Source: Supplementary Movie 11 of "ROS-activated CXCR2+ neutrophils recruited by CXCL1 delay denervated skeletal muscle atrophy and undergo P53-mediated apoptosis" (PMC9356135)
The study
The authors cut the sciatic nerve on one side in adult mice, removing a 0.5 cm piece, so that the gastrocnemius (calf) muscle loses its nerve supply without being injured directly. They then study immune cells and blood vessels in that muscle over the following two weeks.

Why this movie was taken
It is one of a series of eight filmed at set times from 0 h to 14 days after denervation; this is the 6 h time point (label "Den-6h"). The exposed gastrocnemius of a live, isoflurane-anaesthetised mouse (probably wild-type C57BL/6; not stated for this file) is imaged by spinning-disk confocal intravital microscopy. Green is FITC-albumin, a fluorescent plasma protein given intravenously to assess blood vessels. Only green is evident in the frames supplied; vessel-wall (PECAM-1) and neutrophil (Ly6G) labels used elsewhere in the study are not evident. Single panel. Scale bar 10 µm. The frame interval and clip duration are not given; the 6 h label is not a running clock.

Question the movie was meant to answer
How does the labelled albumin behave in and around the muscle's blood vessels 6 h after the nerve is cut?

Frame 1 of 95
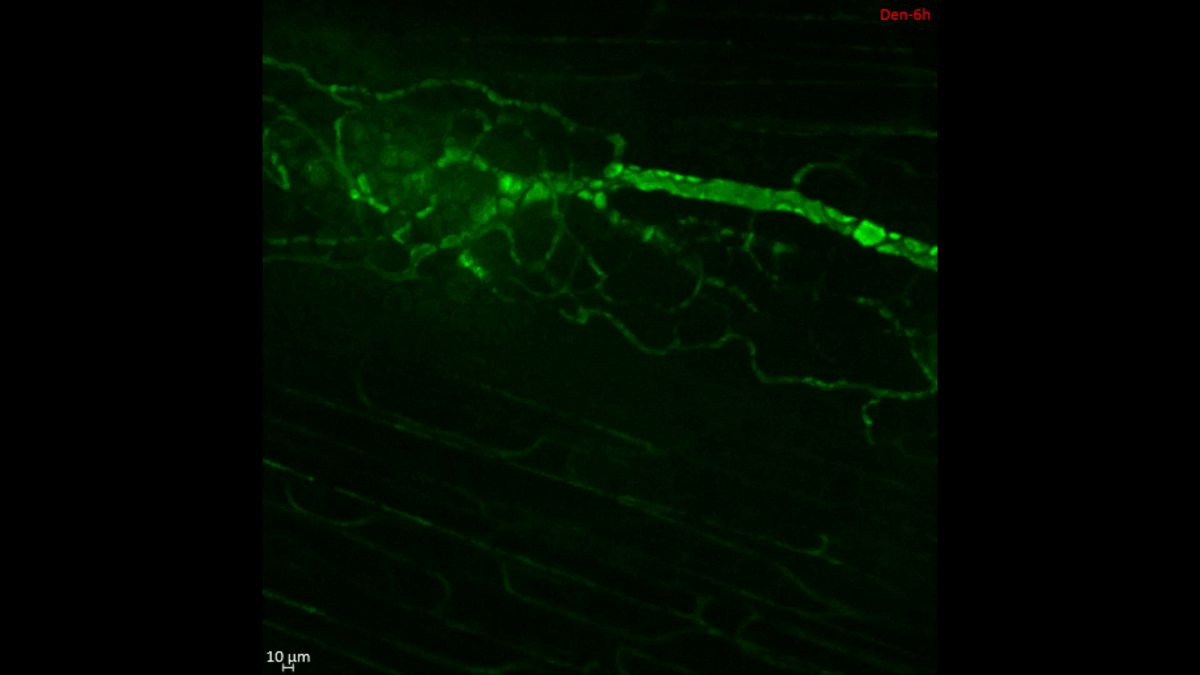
The calf muscle's microcirculation is carrying FITC-albumin six hours after its nerve was cut. Long capillaries run parallel to the muscle fibres, which are unlabelled and dark, with short links joining neighbours. A wider vessel, roughly 20 µm across and probably a venule, runs into a looping capillary network around rounded dark spaces. Those spaces, some about 50 µm wide, are probably fat cells in the connective tissue between fibres.

Endothelial cells normally keep most albumin in the plasma, where it helps hold water by osmotic pressure; only a little crosses to the tissue. The experiment asks whether losing the nerve, without direct muscle injury, weakens that barrier. Venules are the usual site of inflammatory leakage in other tissues.

At this moment most albumin still outlines vessels, and the fibre territory stays dark, so there is no sign of widespread leakage. Broken, beaded signal in many capillaries fits red cells excluding the plasma dye, although flow cannot be judged from one frame. Around the branching region, however, there is a diffuse haze, and bright cell-sized bodies lie along the wider vessel. These could be escaped albumin and perivascular macrophages that have taken it up, but out-of-focus vessels or autofluorescence could also contribute. Whether the haze grows will help separate these.

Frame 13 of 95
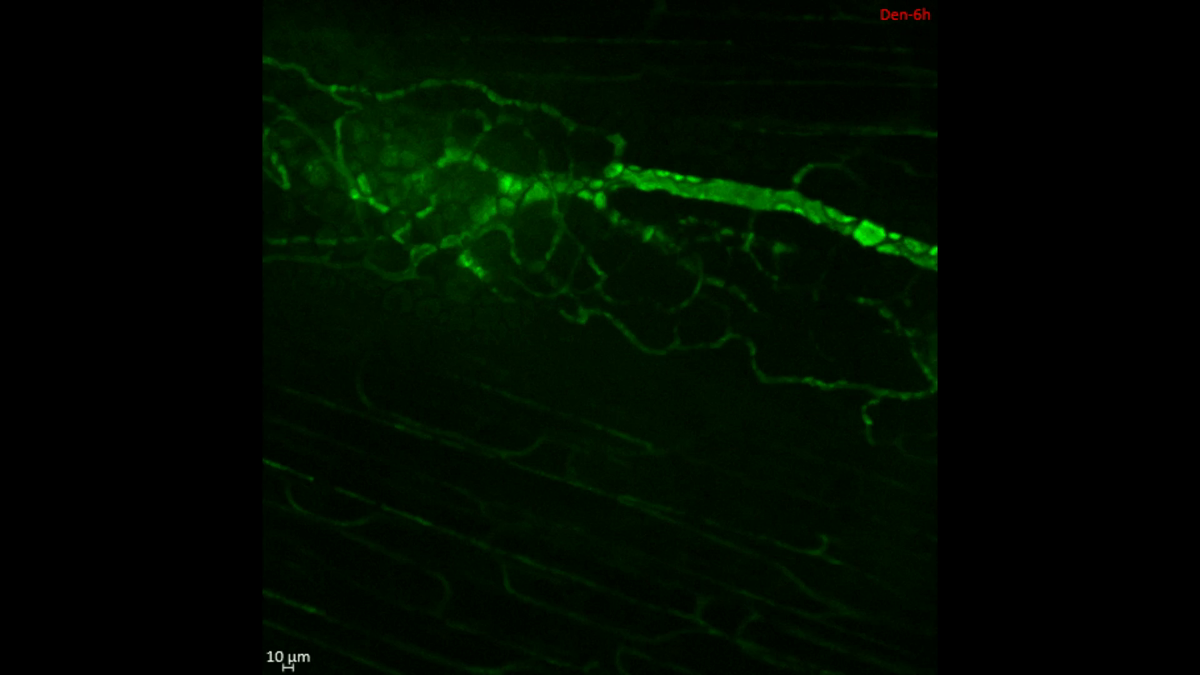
The muscle's microcirculation has not been sampled again: this frame is the same image of the tissue as the first, held on screen. The unchanged haze, the dark fibres and the bright bodies along the wider vessel therefore say nothing yet about whether albumin is leaking or whether any of those bodies can crawl.

The same limit applies to blood flow. The bright and dark segments in the capillaries stay put, including the dashed stretch beside the branching region, but a held image must look like this even if blood is moving. In resting rat muscle, capillary red cells travel at about 240 µm/s (PMC8087980), so in two images truly taken seconds apart a flowing capillary should show a different pattern of cells and plasma. What the single image does show is that injected albumin has reached nearly every vessel in view, fibre capillaries included, so these vessels have been open to the circulation since the dye was given.

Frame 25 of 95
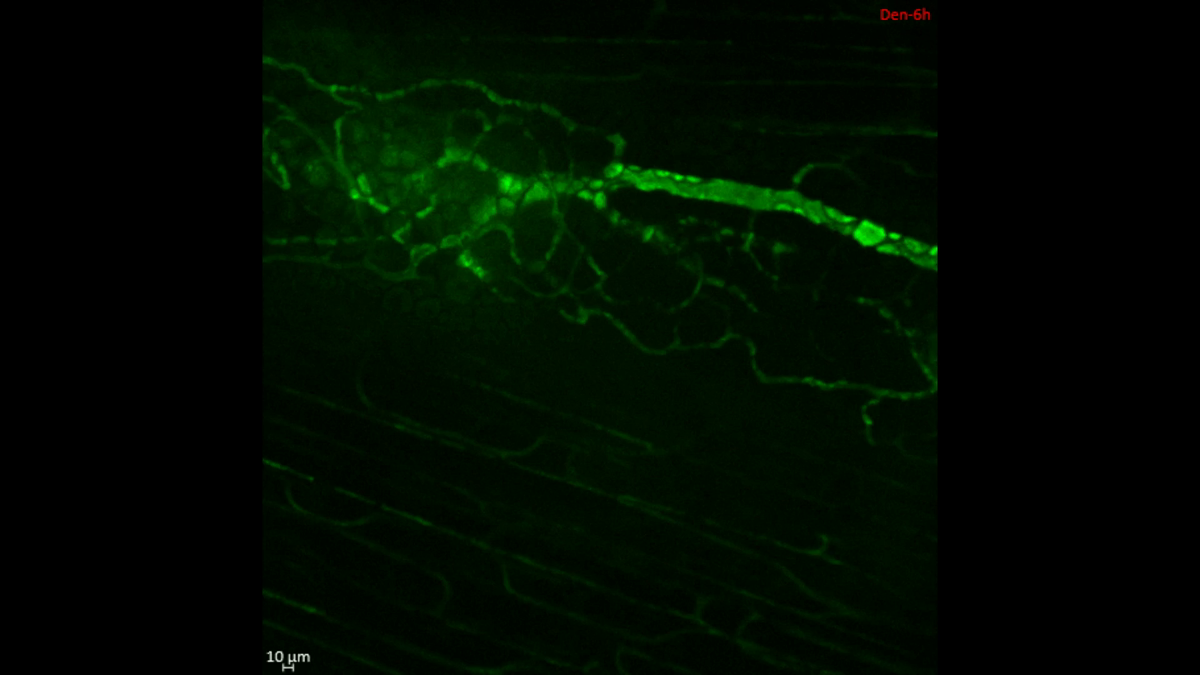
The tissue is still shown in the same held image, so no new leakage, cell movement or flow could have appeared, and its stillness is not evidence against them.

The arrangement of plasma is still informative. The wider vessel, about 20 µm across, has a lumen that is fairly even, as expected if crowded red cells blur during the exposure. One narrow dark notch about 5 µm wide interrupts it near one wall, midway along. An unlabelled blood cell, such as a leukocyte beside the wall, would displace plasma in this way; a strand of tissue crossing over the vessel would look similar. Whether the notch stays or goes in a later image would help tell these apart.

Just beyond the haze, faint rims outline small rounded bodies, about 20–25 µm across, with no obvious capillary around each. They are probably connective-tissue cells, perhaps small fat cells, bordered by a little albumin already outside the vessels; autofluorescence could look similar.

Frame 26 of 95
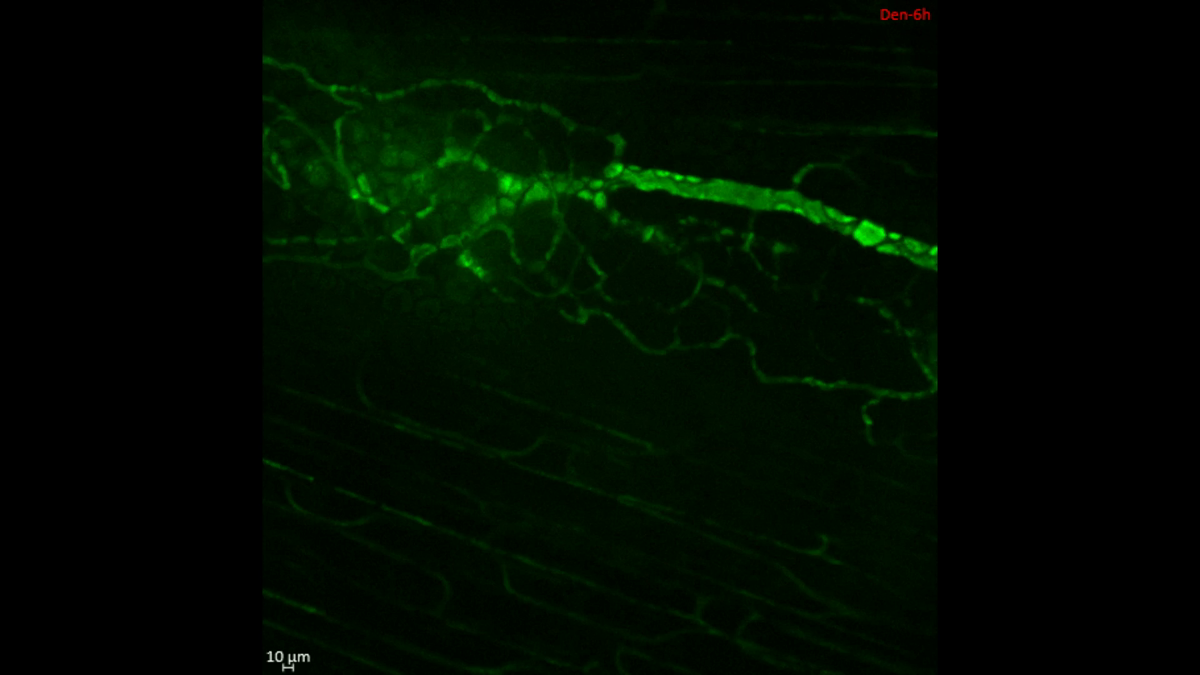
The muscle's vessels show nothing new over this single step because the same image is still held. It has now lasted 26 frames without a fresh sample of the tissue, so leakage, immune-cell movement and flow all remain untested.

The dashed capillary can still be read as a snapshot. Its main gaps are about 5–6 µm long, close to the size of one blood cell, and the plasma segments between them are about 14–20 µm long. That spacing fits single red cells following one another through a narrow capillary with a low cell content; in resting rat muscle, red cells occupy only about a quarter of capillary volume (PMC8087980). Their sharp outline suggests slow or stopped cells unless the exposure was very short. Narrowed segments or unlabelled strands crossing over the capillary could make similar gaps. Even if cells are stalled here, denervation need not be the cause, since anaesthesia or exposing the muscle could also slow flow.

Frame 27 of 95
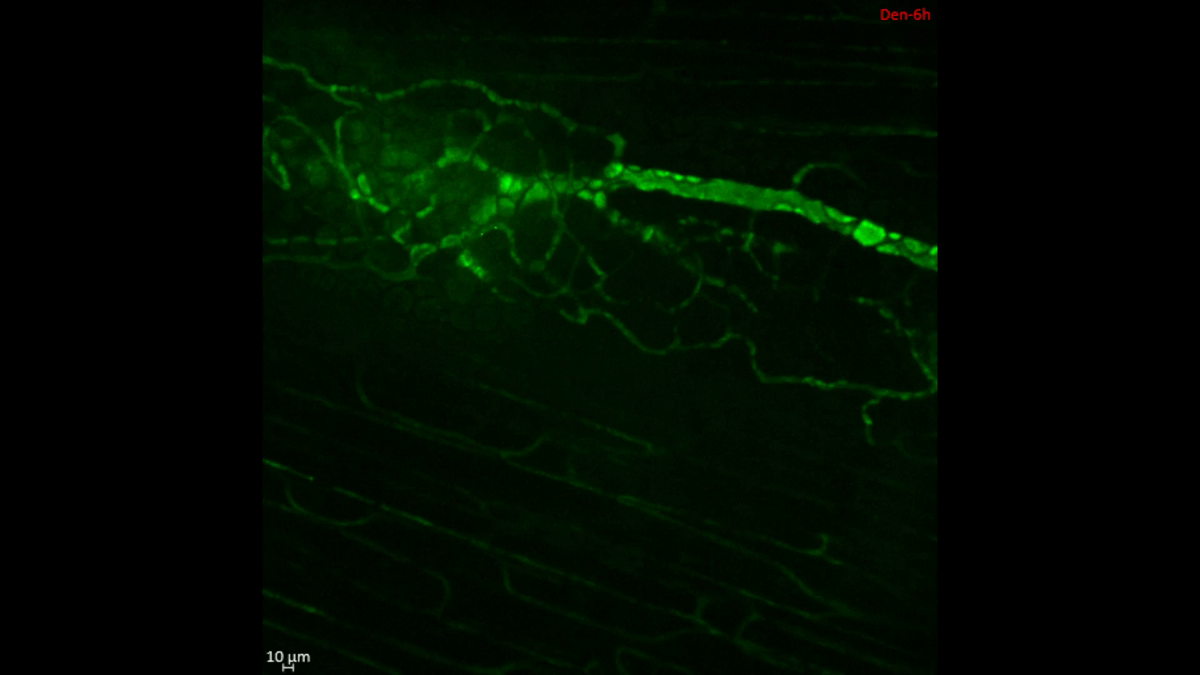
Blood or plasma has shifted in several vessels, in what is the first fresh image of the tissue since the start. The capillary curving down into the haze at its far side carries about a third more FITC-albumin signal along part of its length, and one outlined vessel pocket below the branching region also brightens. In the wider vessel, the dark notch near one wall has filled with plasma. An unlabelled blood cell moving on would do this, and the field has not shifted, so some blood probably moved between the two images.

Most beaded capillaries in the connective tissue, the dashed one included, keep the same gaps. Since plasma filling changed elsewhere, these gaps are now more likely to be slow or stalled cells, or fixed features such as narrowings, although a short interval remains possible. The haze is within 3% of its earlier level, matching a similar small rise across the whole field, so no leak is visible.

Two sharp specks, about 2–3 µm across and 14 µm apart, also appear by the curved capillary beside the branching region. They could be platelet-sized particles or detector noise.

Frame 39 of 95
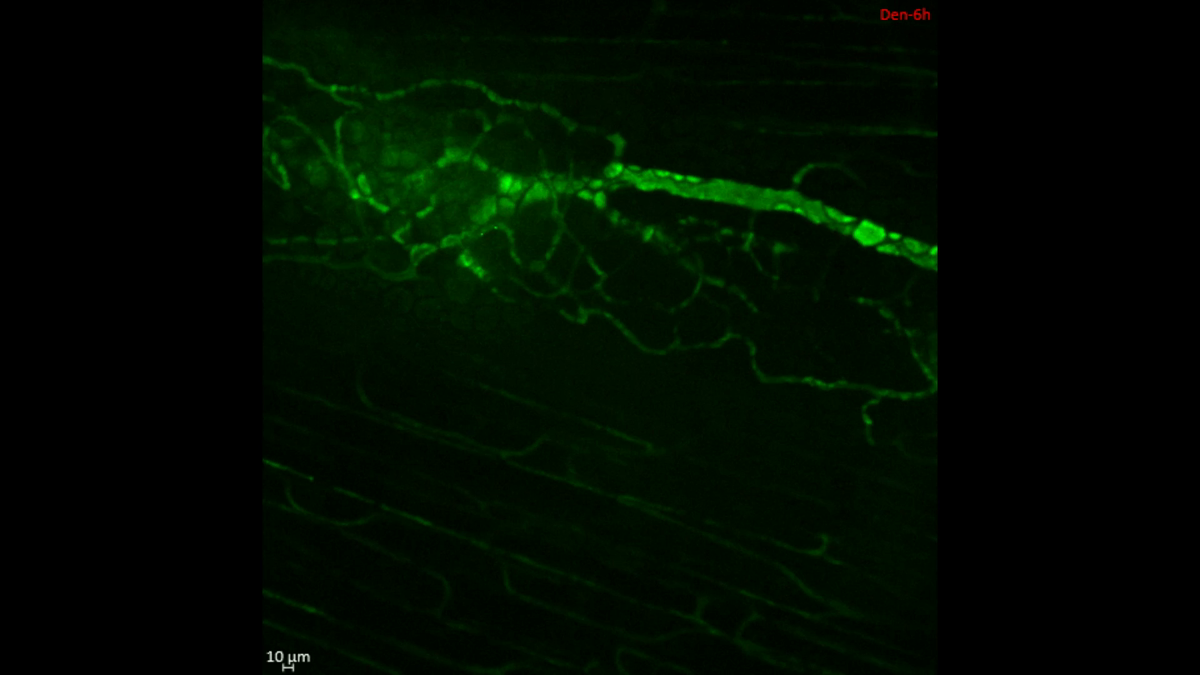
The muscle is still shown in the image that appeared at frame 27, so the steady haze, capillary gaps and specks give no fresh evidence about leakage or flow. The specks beside the branching region keep their places because the image is held, which does not show that anything is lodged or stuck there.

The bright bodies along the wider vessel can be examined in more detail. An angular one, about 25–30 µm across, spans the vessel's full width and is nearly twice as bright as the plasma in the adjacent lumen. A cell that has concentrated albumin by endocytosis could be this bright, such as a perivascular macrophage, but it would be a large one. Another reading is that the body is part of the vessel itself, a pocket of plasma bounded by unlabelled strands: in the companion 12 h movie of another field, thin dark lines divide a whole plasma-filled vessel into similar angular blocks. A cluster of cells, a branch seen end-on or autofluorescence also remain possible.

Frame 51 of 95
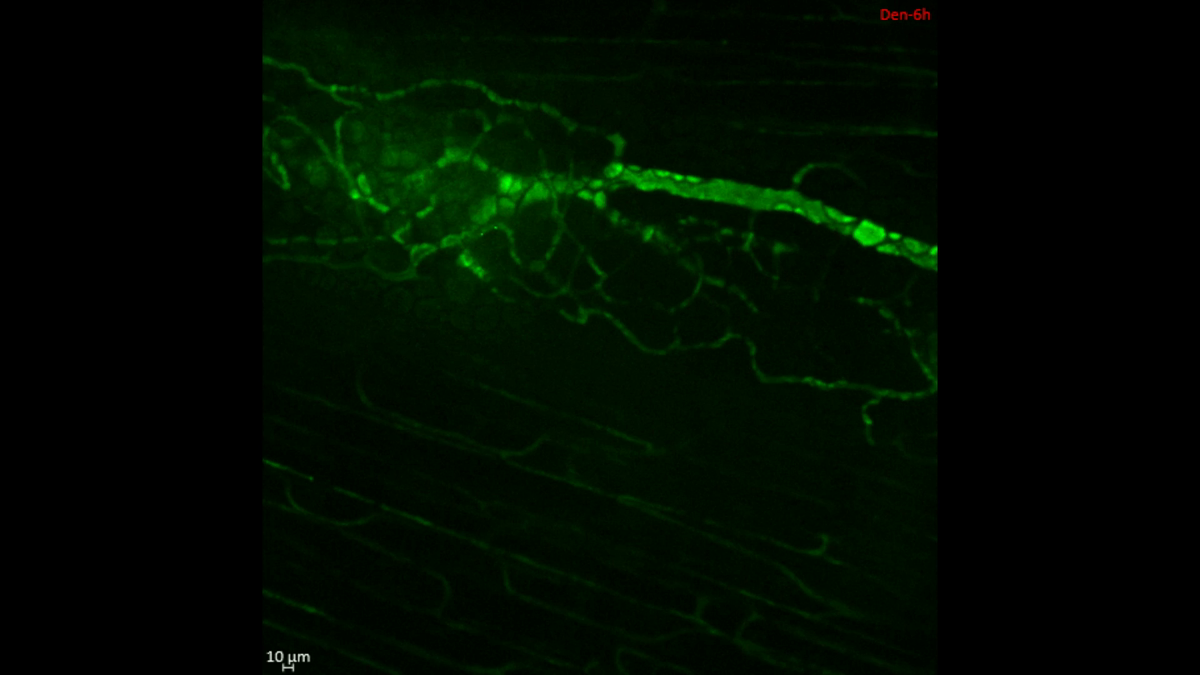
The tissue is still the held image from frame 27, so its steadiness does not test for leakage, even a fast one.

The structure of the haze does offer a clue to its source. Part of it consists of rounded, filled patches about 15–25 µm across that are distinct from one another. Albumin free in tissue fluid would tend to spread around cells and leave them dark, so some of this signal is probably inside cells that have taken albumin up, or is autofluorescence or out-of-focus vessels. Comparison with the image before frame 27 shows the same patches in the same places, so whatever holds the signal did not move between those two samples.

The two specks by the curved capillary are steady here, as they must be in a held image. They are known from one sample only, so neither movement with the plasma nor a permanent detector fault can be judged from them.

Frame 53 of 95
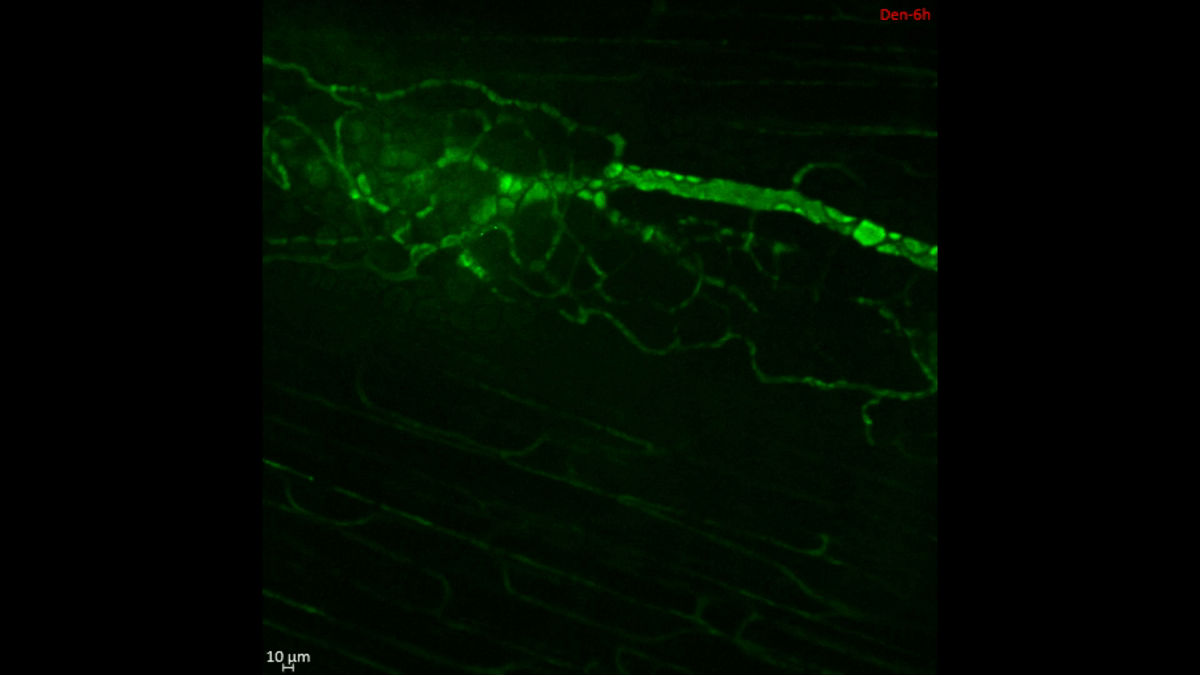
The muscle's vessels show no change over these two steps because the image from frame 27 is still held; leakage and flow are not tested again here.

The resting pattern does show that plasma is unevenly arranged between neighbouring capillaries. The dashed capillary has its gaps, while the one running beside it, a few cell widths away, is filled almost continuously. That neighbour may carry few red cells, because red cells divide unequally at capillary branches in other tissues, or it may carry cells fast enough to blur. The first would need no flow at all.

The dashed capillary is not a special case. Many capillaries looping through this connective tissue are beaded, and their beads also match those in the image before frame 27. A single plugged capillary among flowing neighbours is therefore a poor description; slow flow across much of this network, or fixed features such as narrowings and overlying strands, would fit better.

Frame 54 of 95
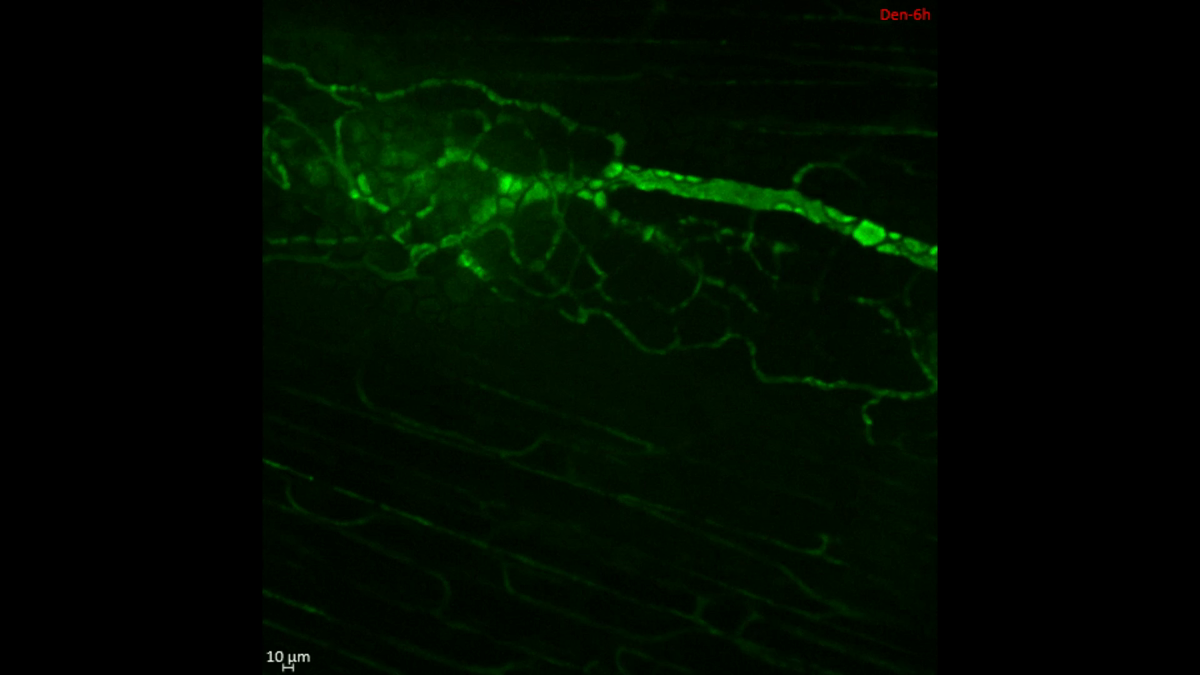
Plasma filling shifts again in a fresh image of the tissue, while the haze stays at the same level and the fibres stay dark. The capillary curving down into the haze at its far side, which brightened at frame 27, falls back to about its first level. Its brightening was therefore temporary, as expected when passing red cells alternately displace and admit plasma. A small focus shift could contribute, but neighbouring capillaries did not rise and fall with it. A few faint capillaries between fibres change slightly in continuity, and a shallow dark notch forms near one wall of the wider vessel, perhaps an unlabelled blood cell arriving there.

Both specks by the curved capillary vanish together, so they were present in one image only. They were brief particles or detector noise; single-image specks of this kind also occur in the companion 0 h and 12 h movies, which favours noise.

The beaded connective-tissue capillaries, the dashed one included, keep their gaps in this third image. With filling changing elsewhere, this favours cells that are barely moving or gaps that are fixed.

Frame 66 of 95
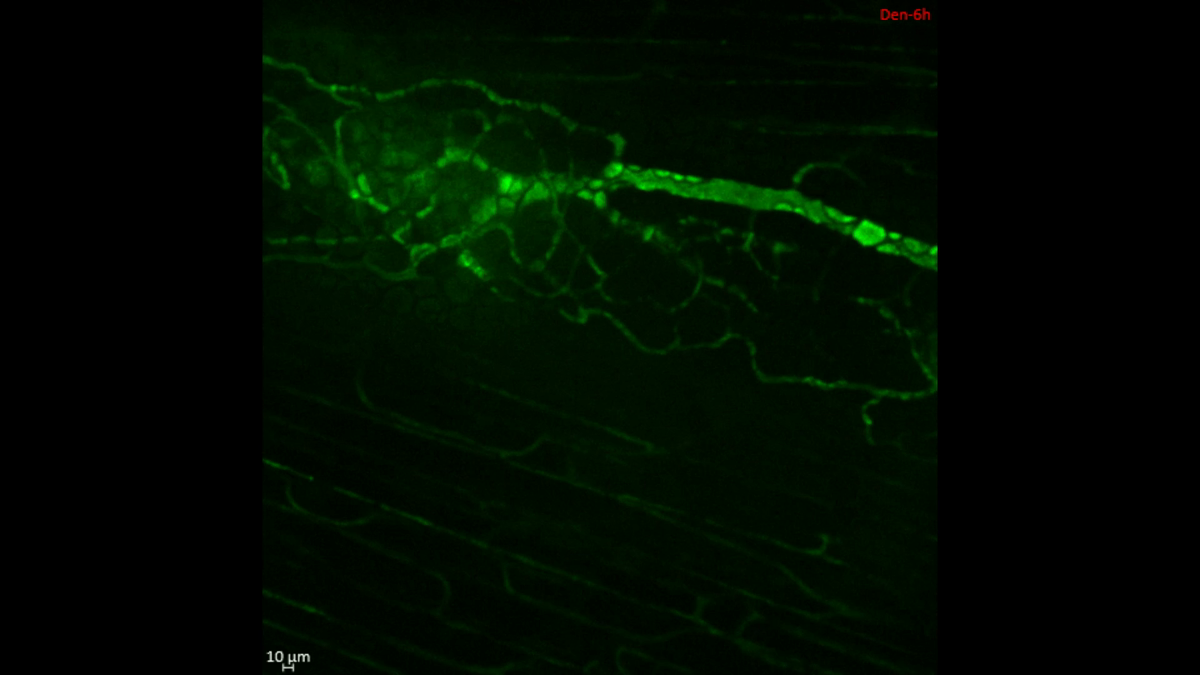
The muscle's vessels show no visible change over these twelve frames, because the image that appeared at frame 54 is being held, as the earlier images were for 26 and 27 frames. Only the changes at frames 27 and 54 have tested the biology so far, and they showed plasma filling shifting in a few vessels, no growth of the haze and no movement of the bright bodies along the wider vessel.

One capillary between the fibres has plasma ending abruptly at a bright point, then a dark gap of about 20 µm before plasma resumes. The gap has kept both its ends in all three images so far. A short train of red cells could fill it, but in a flowing capillary such a train should have moved on between images. Stalled cells, a collapsed stretch or a segment lying out of focus are therefore better explanations. The sharp ends fit a vessel dipping out of focus less well.

